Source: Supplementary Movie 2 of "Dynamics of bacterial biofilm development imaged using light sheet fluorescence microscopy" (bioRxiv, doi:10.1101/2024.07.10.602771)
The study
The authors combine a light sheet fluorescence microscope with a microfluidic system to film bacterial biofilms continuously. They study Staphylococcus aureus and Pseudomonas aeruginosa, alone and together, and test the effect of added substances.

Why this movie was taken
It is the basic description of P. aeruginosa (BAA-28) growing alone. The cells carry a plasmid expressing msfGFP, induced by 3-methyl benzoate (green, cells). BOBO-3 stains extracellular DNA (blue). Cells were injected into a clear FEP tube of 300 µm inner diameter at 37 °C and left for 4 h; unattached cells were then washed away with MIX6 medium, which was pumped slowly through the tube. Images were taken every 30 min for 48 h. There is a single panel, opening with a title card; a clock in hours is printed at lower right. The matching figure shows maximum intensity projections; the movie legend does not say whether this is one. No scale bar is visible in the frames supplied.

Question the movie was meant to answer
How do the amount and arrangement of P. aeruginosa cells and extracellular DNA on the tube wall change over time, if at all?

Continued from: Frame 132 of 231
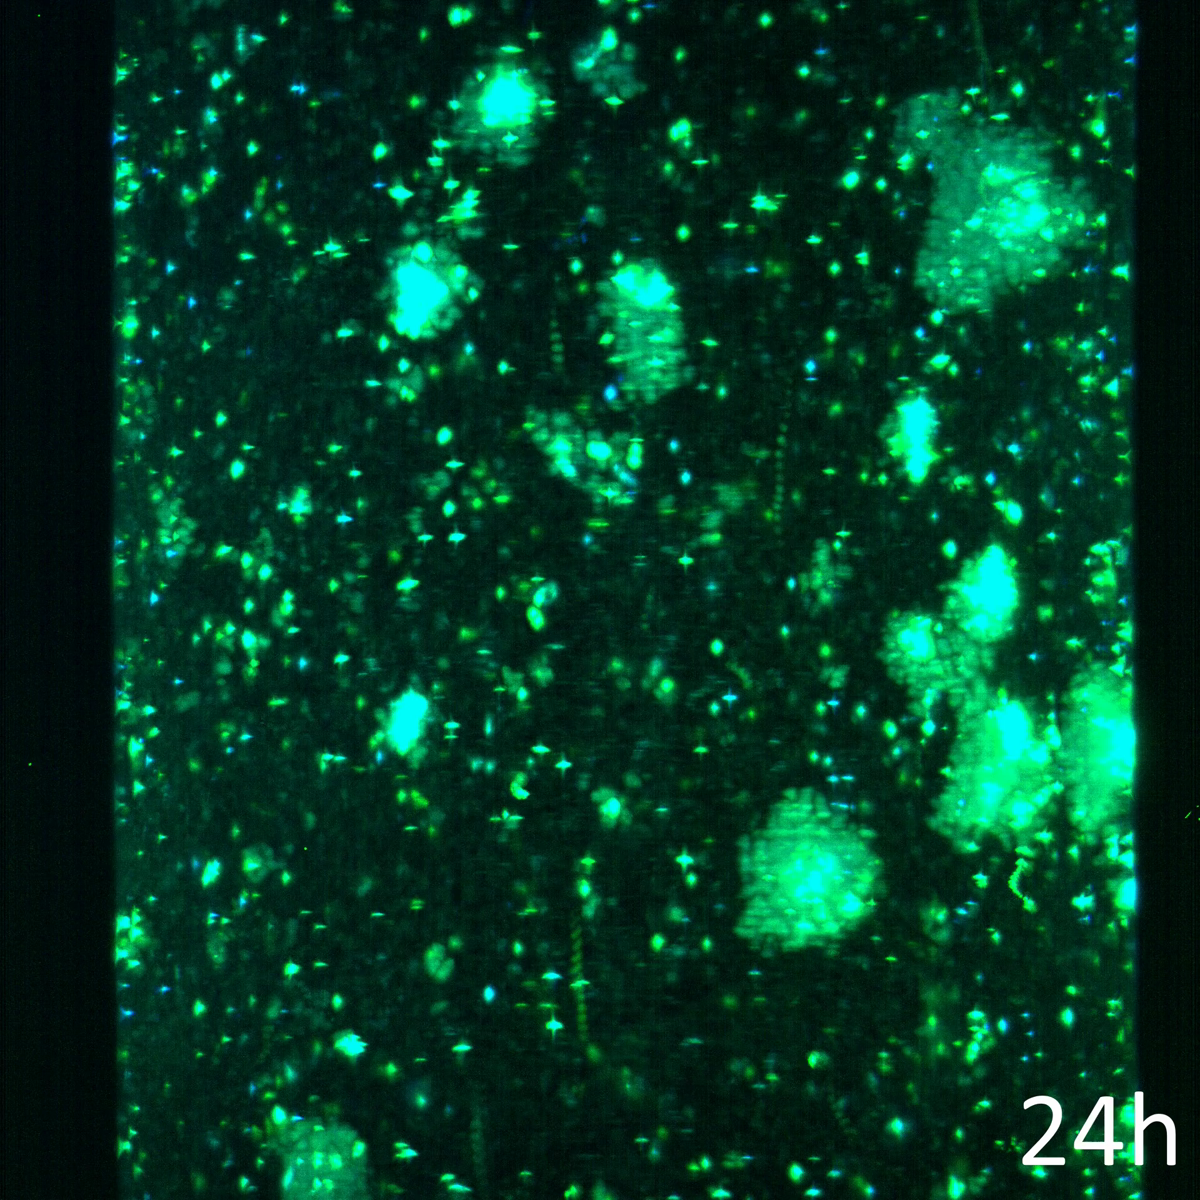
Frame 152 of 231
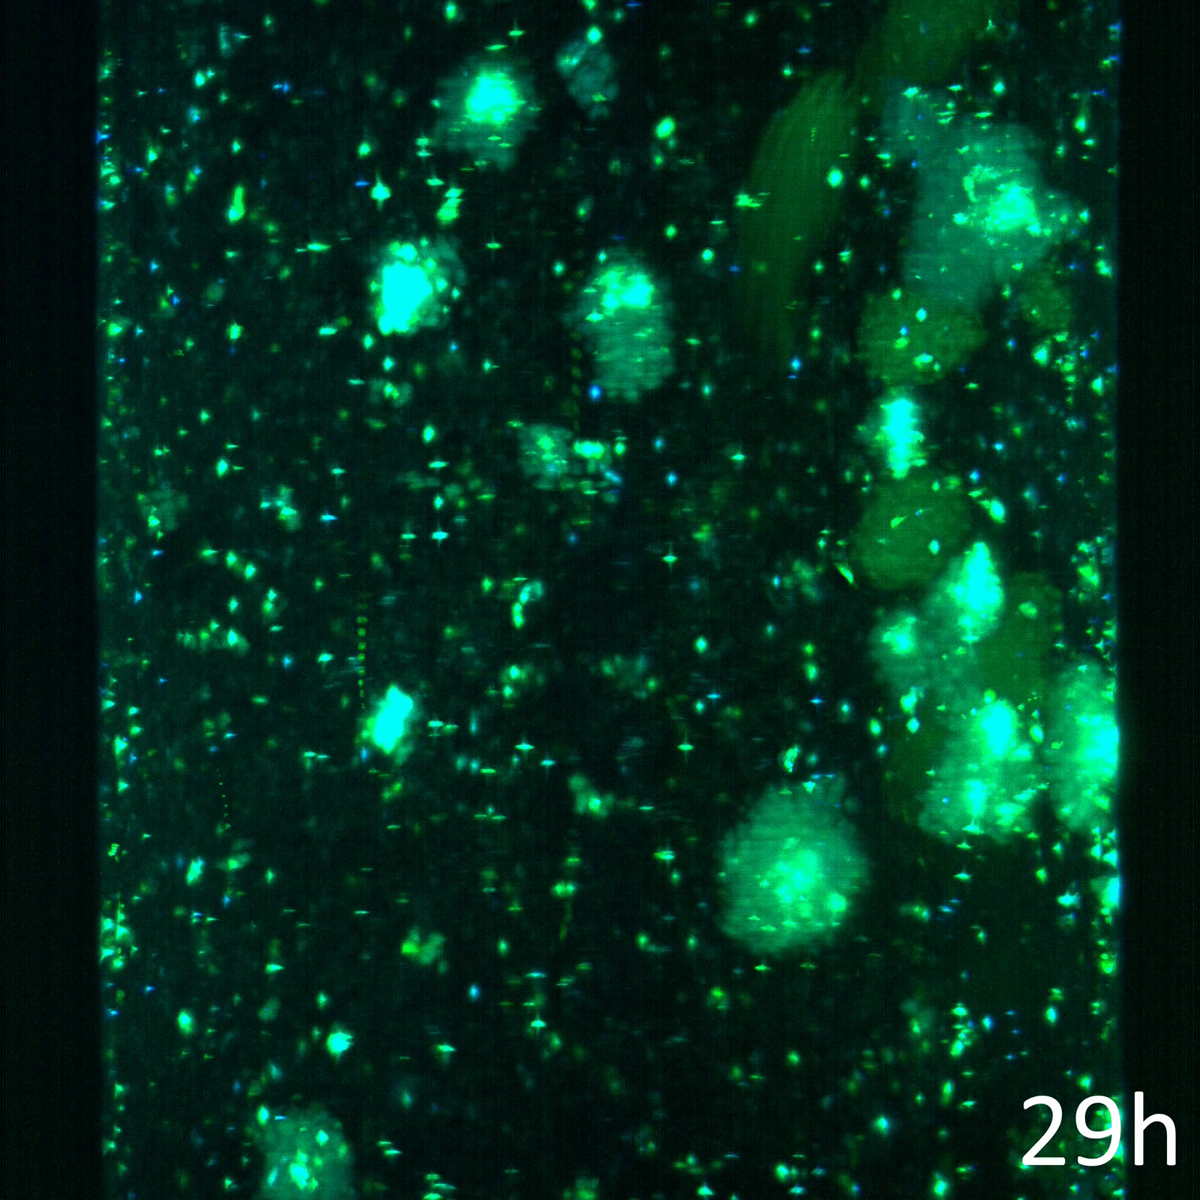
The anchored colonies have stopped expanding, while loosely held live biomass gathers around those along one side of the tube. From 24 to 29 h every large colony keeps its site and nearly its outline, so net growth there is close to zero: division may have slowed, or new cells may be leaving as fast as they form. This weakens my picture of steadily outward-growing margins.

By 29 h, several margins are about a fifth dimmer in msfGFP and smoother, while the cores stay bright. Their BOBO-3 falls almost in step, so the dimming does not point to more leaky cells; limited oxygen or inducer could explain it, though detection may contribute.

Feathery material and a ribbed streak about 200 µm long along the tube axis appear at 27 h, both carrying BOBO-3 as well as msfGFP. A smooth, rounded patch follows at 28 h; by 29 h that is gone and several patches, about 30 µm or longer, lie elsewhere. These later patches show msfGFP with little BOBO-3, so they are probably soft flocs or streamers of mostly live cells, moving or weakly tethered. Whether these colonies shed them or flow delivered them is unresolved.

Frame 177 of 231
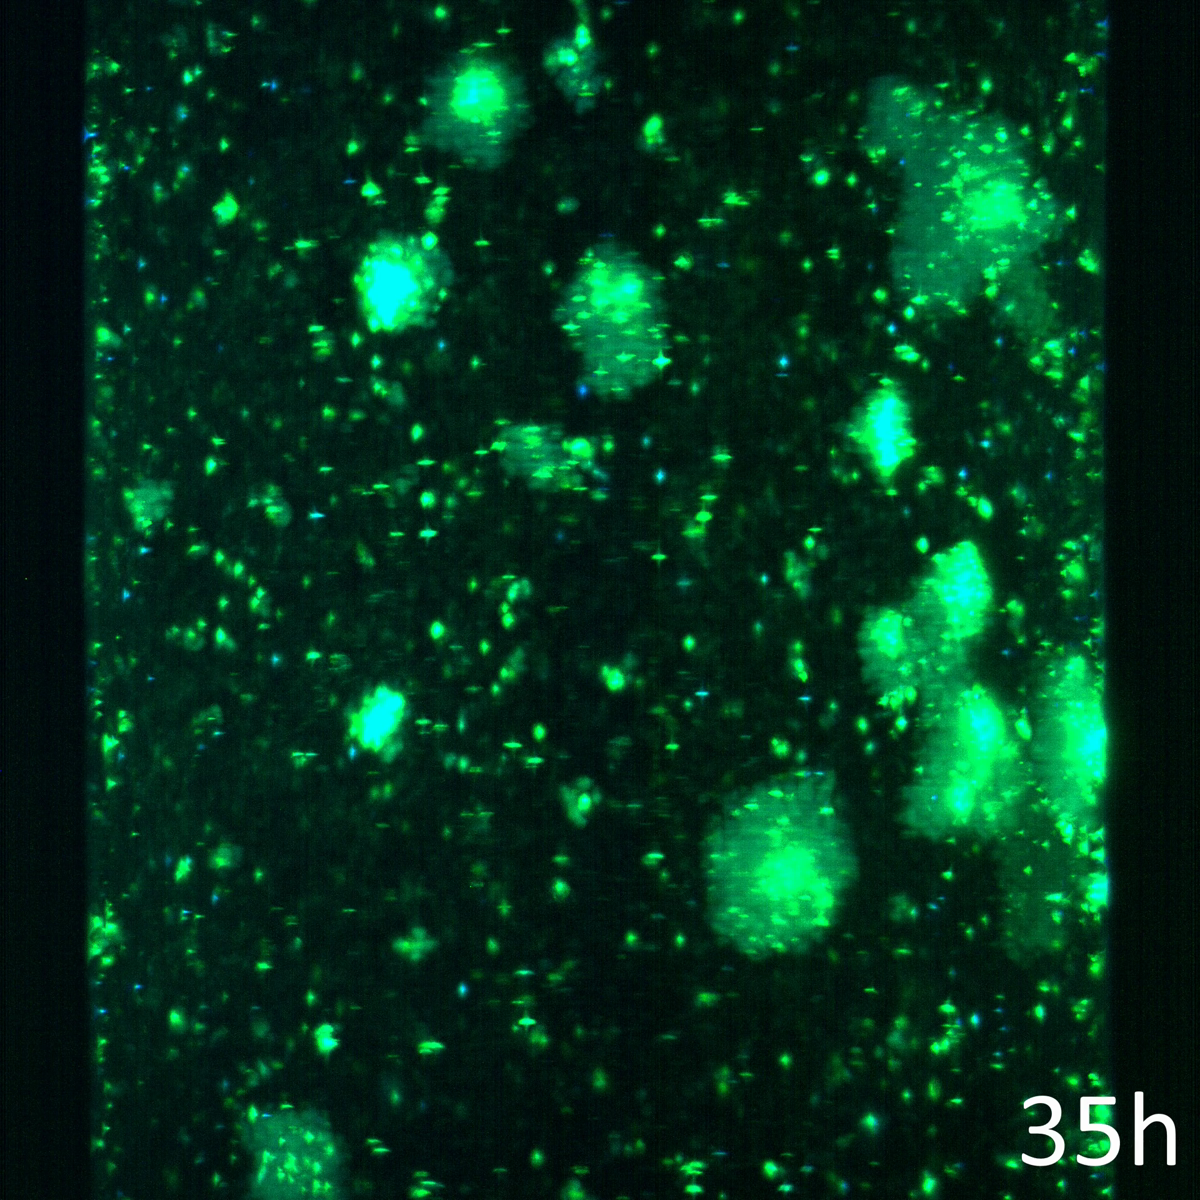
The anchored colonies remain in a near steady state from 29 to 35 h, keeping their sites and nearly their outlines, so any new cells are roughly balanced by loss, or division is slow. Loose live biomass is much more changeable, but some of it is now captured. msfGFP-positive flocs or streamers pass along the same side, largely clear by 31 h, return as diffuse patches at 32 h and as a long ribbed streak at 33 h, then mostly clear. One patch at the edge of the large colony near that side, among those seen at 29 h, stays when the others leave and holds its brightness to 35 h. A second, beside the wall just beyond the joined colonies, stays from 33 to 35 h while fading slightly. Both are probably flocs that lodged against existing colonies, so arrival from the flow could add to local division. Wall cells are also better held: the share of msfGFP spots keeping position between half-hour images rises from about 70% to nearly 80%.

BOBO-3 gradually weakens relative to msfGFP, but the most compact cores keep it longest. Wall specks shift similarly in place, favouring bleaching, lower dye supply or detection, although DNA degradation or rising msfGFP could contribute. No connecting DNA network appears.

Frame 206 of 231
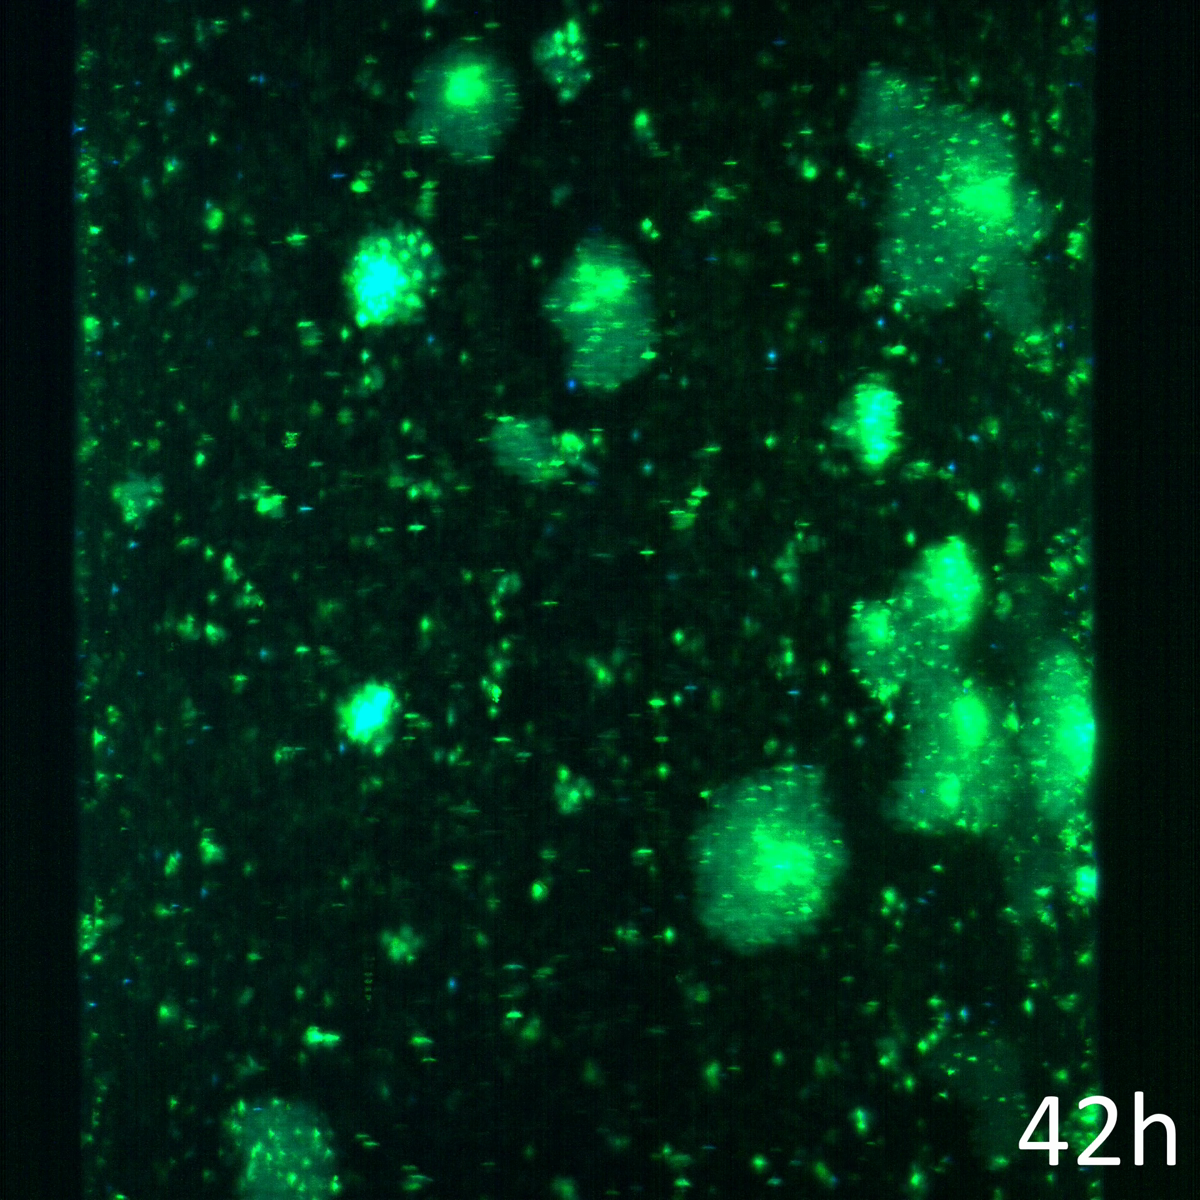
The anchored biofilm holds its steady state through another 7 h: every large colony keeps its site and nearly its outline, with a slight common shift of the whole tube, so any division is matched by loss or has slowed. Loose biomass has quietened too. No large streamer passes; thin beaded trails of drifting cells or clumps are the main signs of movement.

Captured flocs can last. The patch at the edge of the large side colony is still there at 42 h, only slightly dimmer. The patch beside the wall narrows and fades to roughly half its earlier brightness above the surroundings, but remains. New diffuse material, 30 µm or longer, arrives farther along the same side at 41 h, shifts along the wall by 42 h and appears to settle. Arrival from the flow can therefore add biomass that stays for hours, although fading could mean loss of cells or of reporter signal.

In several colonies, including the joined ones, bright msfGFP specks become modestly more numerous against a dimmer margin. Individual cells or small clumps may be retaining higher expression while neighbours lose reporter, inducer or oxygen; cells settling on top are another possibility. BOBO-3 fades further in the joined colonies but persists in compact cores, and still no connecting DNA network appears.

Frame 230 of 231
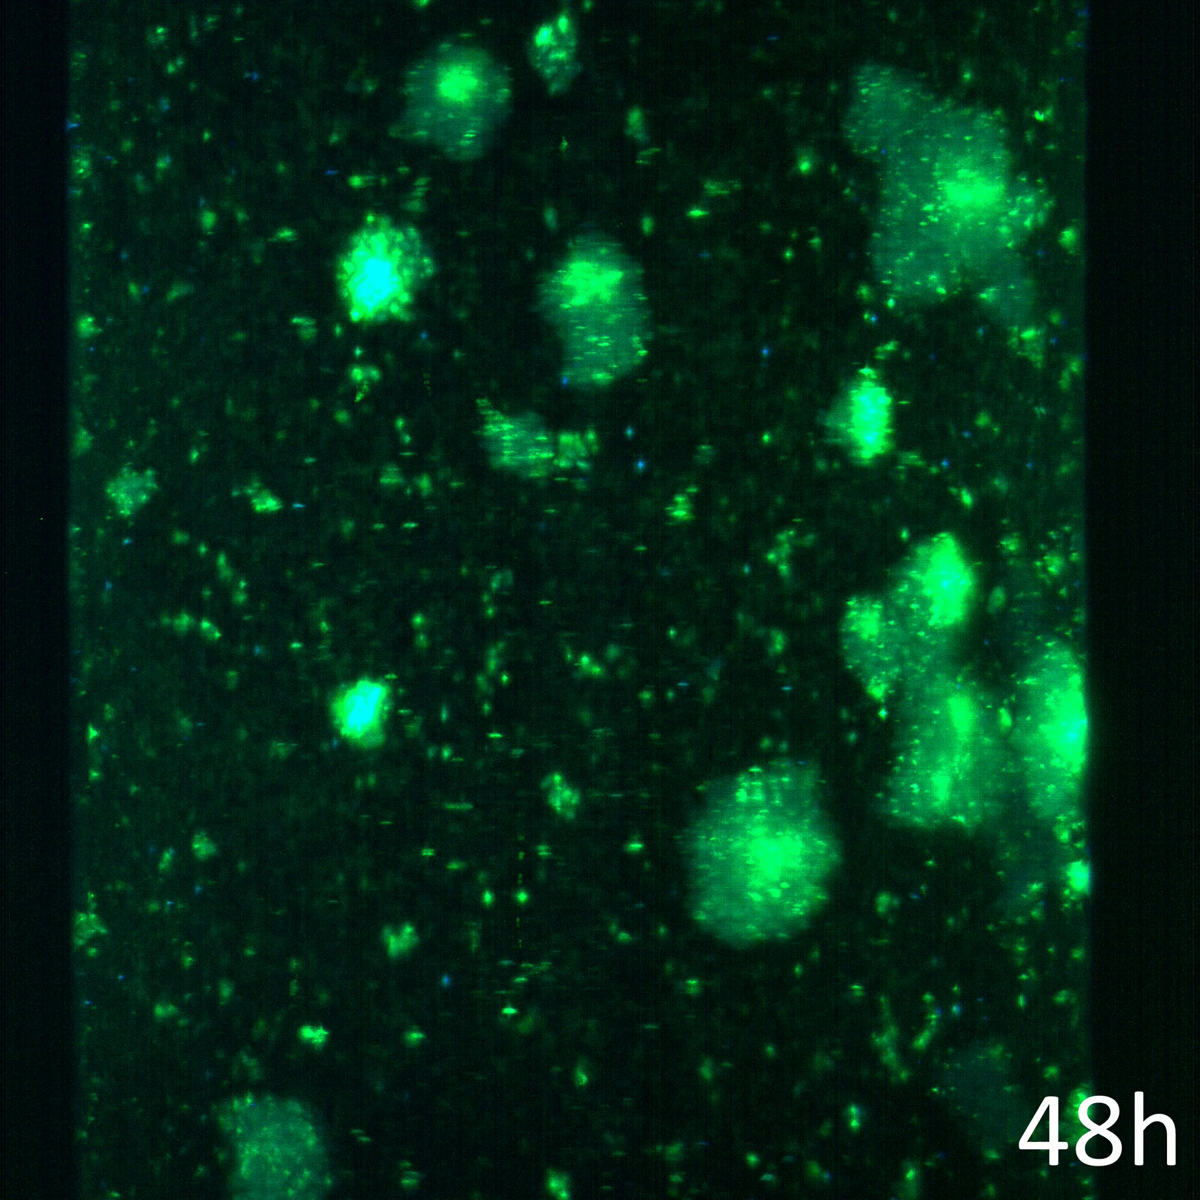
The anchored biofilm ends the 48 h much as it was at 24 h: over these last 6 h every large colony keeps its site and outline, and most small wall clusters also stay put. Any division is therefore still balanced by loss, or cells are close to stationary; limited nutrients or oxygen could cause either. Three lodged patches of soft, msfGFP-positive material remain along one side, including the one that arrived at 41 h, which now holds its place to the end. Only a few thin beaded trails show cells or clumps drifting past.

The bright msfGFP specks do not keep increasing in contrast. In the large round colony they are most prominent around 44–45 h, then dim by 48 h as many wall specks weaken too. The growing speck contrast I noted before was thus not a lasting trend, and falling expression, inducer or oxygen, bleaching or detection fits better than cell loss.

BOBO-3 persists in the compact cores, with scattered wall spots. Overall, early colony growth gave way to a patchy plateau, with accessible DNA concentrated locally and no connecting network detected; the probable view change at 24 h prevents a continuous growth curve.

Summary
P. aeruginosa builds this biofilm from a few anchored founders whose descendants stay together, while flow delivers and removes looser cells. At 1 h the wall holds scattered BOBO-3 spots, probably dead cells or stuck DNA, and almost no detectable msfGFP. Microcolonies become visible between 4 and 8 h, enlarging about twofold per hour when faint and about 1.5-fold per hour by 8 h. BOBO-3 specks appear inside them at 9–10 h. BOBO-3 then jumps everywhere around 11 h; the peak passes, but colonies and old wall spots stay two to three times brighter than before, so a staining or detection change and some real DNA exposure are hard to separate. Dispersed, mostly mobile live cells multiply from 13 to 19 h, then thin by 23 h, as neighbouring colonies spread and meet. At 24 h the view probably moves to another stretch of wall, with about ten separate or touching colonies. From there to 48 h these keep their sites and nearly their outlines, so division has slowed or is matched by loss. Loose flocs pass mainly at 27–33 h, but three patches lodge along one side and remain at 48 h.

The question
The movie answers this partly. Live cells clearly change from almost undetectable (frame 41) to microcolonies (frames 70–80), then to a patchy arrangement of colonies that holds steady (frames 132–230). DNA is first seen as isolated wall spots, later also inside colonies, where it stays after the 11 h peak (frames 77–86), and in their cores (frames 127–152); by frame 230 it is most evident in a few compact cores. No connecting DNA network appears. Amounts are less certain: the probable view change at 24 h breaks the growth curve, brightness shifts affect many sites together, and BOBO-3 cannot separate matrix DNA from dead cells.

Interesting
First, the colonies stop expanding while bare wall remains between them (24–48 h). Growth may be limited by nutrients or oxygen, or balanced by shedding. The plateau is clear in projection, though thickness could still change; its cause is unknown. Measuring colony volume, counting cells in the effluent and changing nutrient or oxygen supply would help.

Second, small compact colonies keep BOBO-3-rich cores to 48 h, while broad, diffuse ones largely lose theirs. DNA may help hold compact colonies together, or dense packing may retain dead cells and dye. I am moderately sure of the difference, unsure of its cause. DNase treatment, fresh dye late in growth and a separate membrane-damage stain could test this.

Third, msfGFP-positive flocs, mostly poor in BOBO-3, pass along one side. Many leave within half an hour, but one lodges at a colony edge at 29 h and stays to 48 h, a second lodges at 33 h and slowly fades, and a third arrives at 41 h and also stays. Flow may therefore add biomass as well as spread cells downstream. The lodging is clear; the flocs' source and viability are not. Faster imaging, differently labelled upstream cells and culturing the effluent could trace them.

